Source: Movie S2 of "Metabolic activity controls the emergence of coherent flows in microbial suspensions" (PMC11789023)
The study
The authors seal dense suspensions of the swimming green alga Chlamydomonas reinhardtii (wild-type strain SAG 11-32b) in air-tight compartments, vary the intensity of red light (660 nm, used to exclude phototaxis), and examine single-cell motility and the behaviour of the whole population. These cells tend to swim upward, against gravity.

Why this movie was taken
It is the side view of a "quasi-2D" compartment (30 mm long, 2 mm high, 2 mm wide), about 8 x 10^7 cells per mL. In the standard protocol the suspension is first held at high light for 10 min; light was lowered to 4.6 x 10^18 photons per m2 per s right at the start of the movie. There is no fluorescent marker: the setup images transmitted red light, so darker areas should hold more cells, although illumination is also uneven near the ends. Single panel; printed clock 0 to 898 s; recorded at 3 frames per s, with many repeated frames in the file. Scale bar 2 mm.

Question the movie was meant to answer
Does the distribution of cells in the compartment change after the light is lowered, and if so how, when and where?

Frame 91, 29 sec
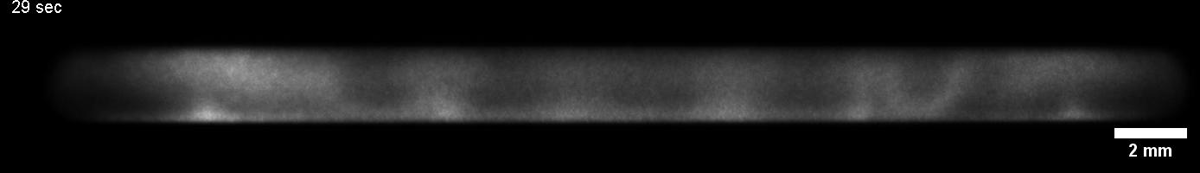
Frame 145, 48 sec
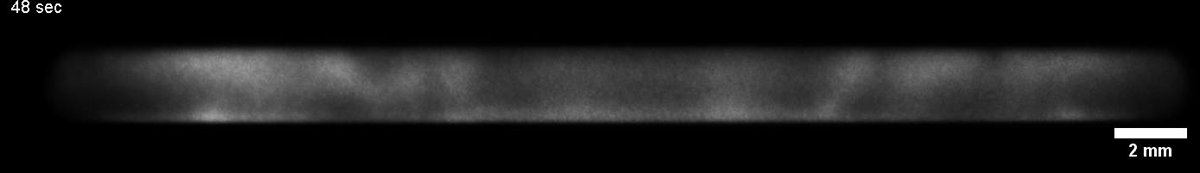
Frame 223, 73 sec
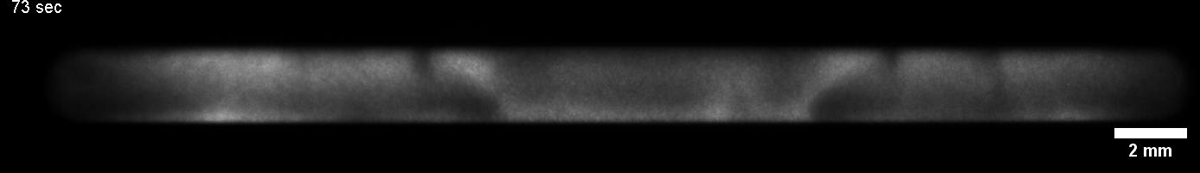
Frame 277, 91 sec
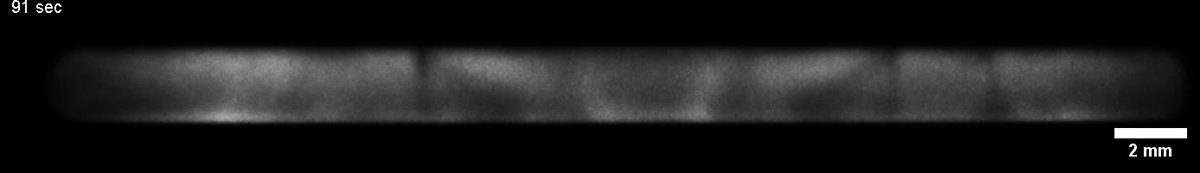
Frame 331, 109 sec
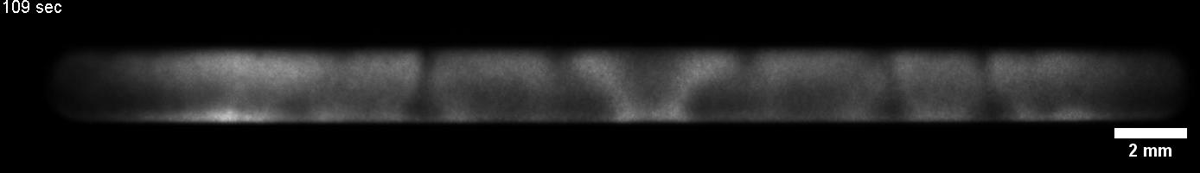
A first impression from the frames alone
Overturning starts at both ends and tips one top-heavy zone after another until the two sides meet at the centre. Seen: from about 13-18 s crowded suspension moves inward along the lower half near both ends and sparse suspension is lifted above it. The same inversion then breaks out at successive zones (about 29, 48, 73, 91 s) and closes at the centre by about 128-136 s, nearly mirror-symmetric. Each edge creeps at about 35-40 µm/s, yet the disturbance covers roughly half the 30 mm length in about two minutes, so it outruns its own fronts. Established: sideways differences in algal density drive flow without a threshold (PMC13014229), and bioconvection is usually described as growing everywhere from a uniform layer. Inference: the ends supply the density difference, and each overturned zone destabilises its metastable neighbour, like a travelling conversion front. Nothing in the background predicts a direction of spread.

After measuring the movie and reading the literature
Algal overturning sweeps inward from both ends
In one movie of a sealed trough of swimming algae, lowering the light made the layer overturn near both ends first and then zone by zone to the middle within about two minutes; the source paper already states the edge-to-centre spread, while the side view adds that the first five strong central sinking plumes formed on sparse bands already present before dimming.

What could not be tested comes first: this is one side-view movie with no undimmed control and no change of length or lighting, so the order of events can be measured but its cause cannot.

When the light is lowered, the top-heavy algal layer does not overturn everywhere at once. Near both ends the lower half darkens and the upper half clears by 14-18 s; inversion then proceeds inward and closes near 18 mm at about 127 s. Distance from the nearer end predicts onset (rho 0.96); absolute brightness does not (rho -0.15). Cells move inward on the floor and outward at the top near both ends, and the same method recovers sensible speeds in late plumes. Floor tongues creep at 28-38 µm/s while the disturbance travels at 90-110 µm/s. The difference arises because new sinking sites open ahead: in 5 of 6 neighbouring pairs the inner site inverts before the gap behind it, clearly in three.

Two details correct the first reader. End zones several millimetres long tip almost together, rather than creeping from the wall. And the layer is already banded before dimming. The bands vanish later under the same light, so they are cells, not lamp. The first strong central plumes, picked automatically, fall on or close to these sparse bands (4 of 5 within 0.5 mm at 133 s, the fifth just outside; p at most 0.004). The match is lost when weaker or later plumes are counted (p mostly 0.16-0.54). Sparse places also overturn earlier than the smooth sweep.

The best explanation is a convection front entering from the ends, about 50%. Triggering of a metastable neighbour is inferred. A delay gradient, with each zone unstable on its own clock, is nearly as good: local growth is similarly fast everywhere, and the paper notes uneven oxygen depletion. Onset within 16 s, against 220 s in 3D compartments, makes a pure oxygen clock harder, not impossible. Movie S1 repeats the edge-to-centre order, but its inner half becomes patchy nearly together.

The claim that nothing predicts a direction does not hold for the paper, which states that plumes start at the edges and move to the centre. So the headline is in print. What remains is the side-view sequence, its speeds and the early plume-band match, absent from the text and the figures viewed. PMC13014229 shows wall-started rolls under phototaxis. The next test is whether first plumes fall on earlier sparse bands in the deposited replicates.

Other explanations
1. Delay gradient: each zone becomes unstable on its own clock, sooner near the ends, through oxygen or light. For: the paper's remark that oxygen depletes at different rates with local cell concentration; end zones tipping together; similar growth everywhere; sparse bands inverting early. Against: onset does not follow absolute brightness, and the brightest place (about 6 mm) is among the first; onset at 14-16 s is far shorter than the 220 ± 60 s given for 3D compartments, so an oxygen clock needs an already nearly anoxic start. Not excluded. 40%.
2. Gravity current from crowded ends as the whole story. For: floor-in, top-out flow. Against: tongues at 28-38 µm/s cannot carry a 90-110 µm/s sweep. 7%.
3. Exposure, lamp or display artefact. Against: stable brightness, raw-image plumes, band pattern vanishing under the same light, same order in S1. 3%.
Open: central band contrast falls only from 0.30 at 8 s to 0.24 at 58 s, although the paper's D would erase 4 mm bands in about 25 s (my estimate). Weak rolls already running at high light would explain it; not measured.

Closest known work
PMC11789023 (source, opened): same edge-to-centre spread, stated from top view. Left over: zone-by-zone side view, speeds, band-plume match, in one movie.
PMC13014229 (opened, passages), nearest other paper: sideways Chlamydomonas density gradients drive rolls without threshold, starting at a lateral wall and spreading; driven by phototaxis to side light, not red-light dimming of a top-heavy layer. Supports the plausibility of wall seeding, does not test it here.
PMC10063821 (opened, passages): Euglena spots arise almost everywhere, then gather centrally.
PMC12806025 (opened, passages): bacterial plume lattice; randomly placed plumes migrate and merge.
From memory, not opened: fronts invading from end walls in ordinary convection and Taylor vortices; a lead only.

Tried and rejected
Absolute brightness as the cause of order: no correlation. Bands as lamp unevenness: rejected (late between-plume sd 0.008, initial 0.084). Band match as ratio artefact: rechecked on raw dark minima; my first test used five sites chosen by eye (p about 0.01), redone with automatic picks, where only strong early plumes match. 'Distance sets when, bands set where': dropped, bands also shift timing. Mid-trough flow: not measurable. A first growth fit returned nothing and was redone. Literature searches gave mostly nanofluid models.

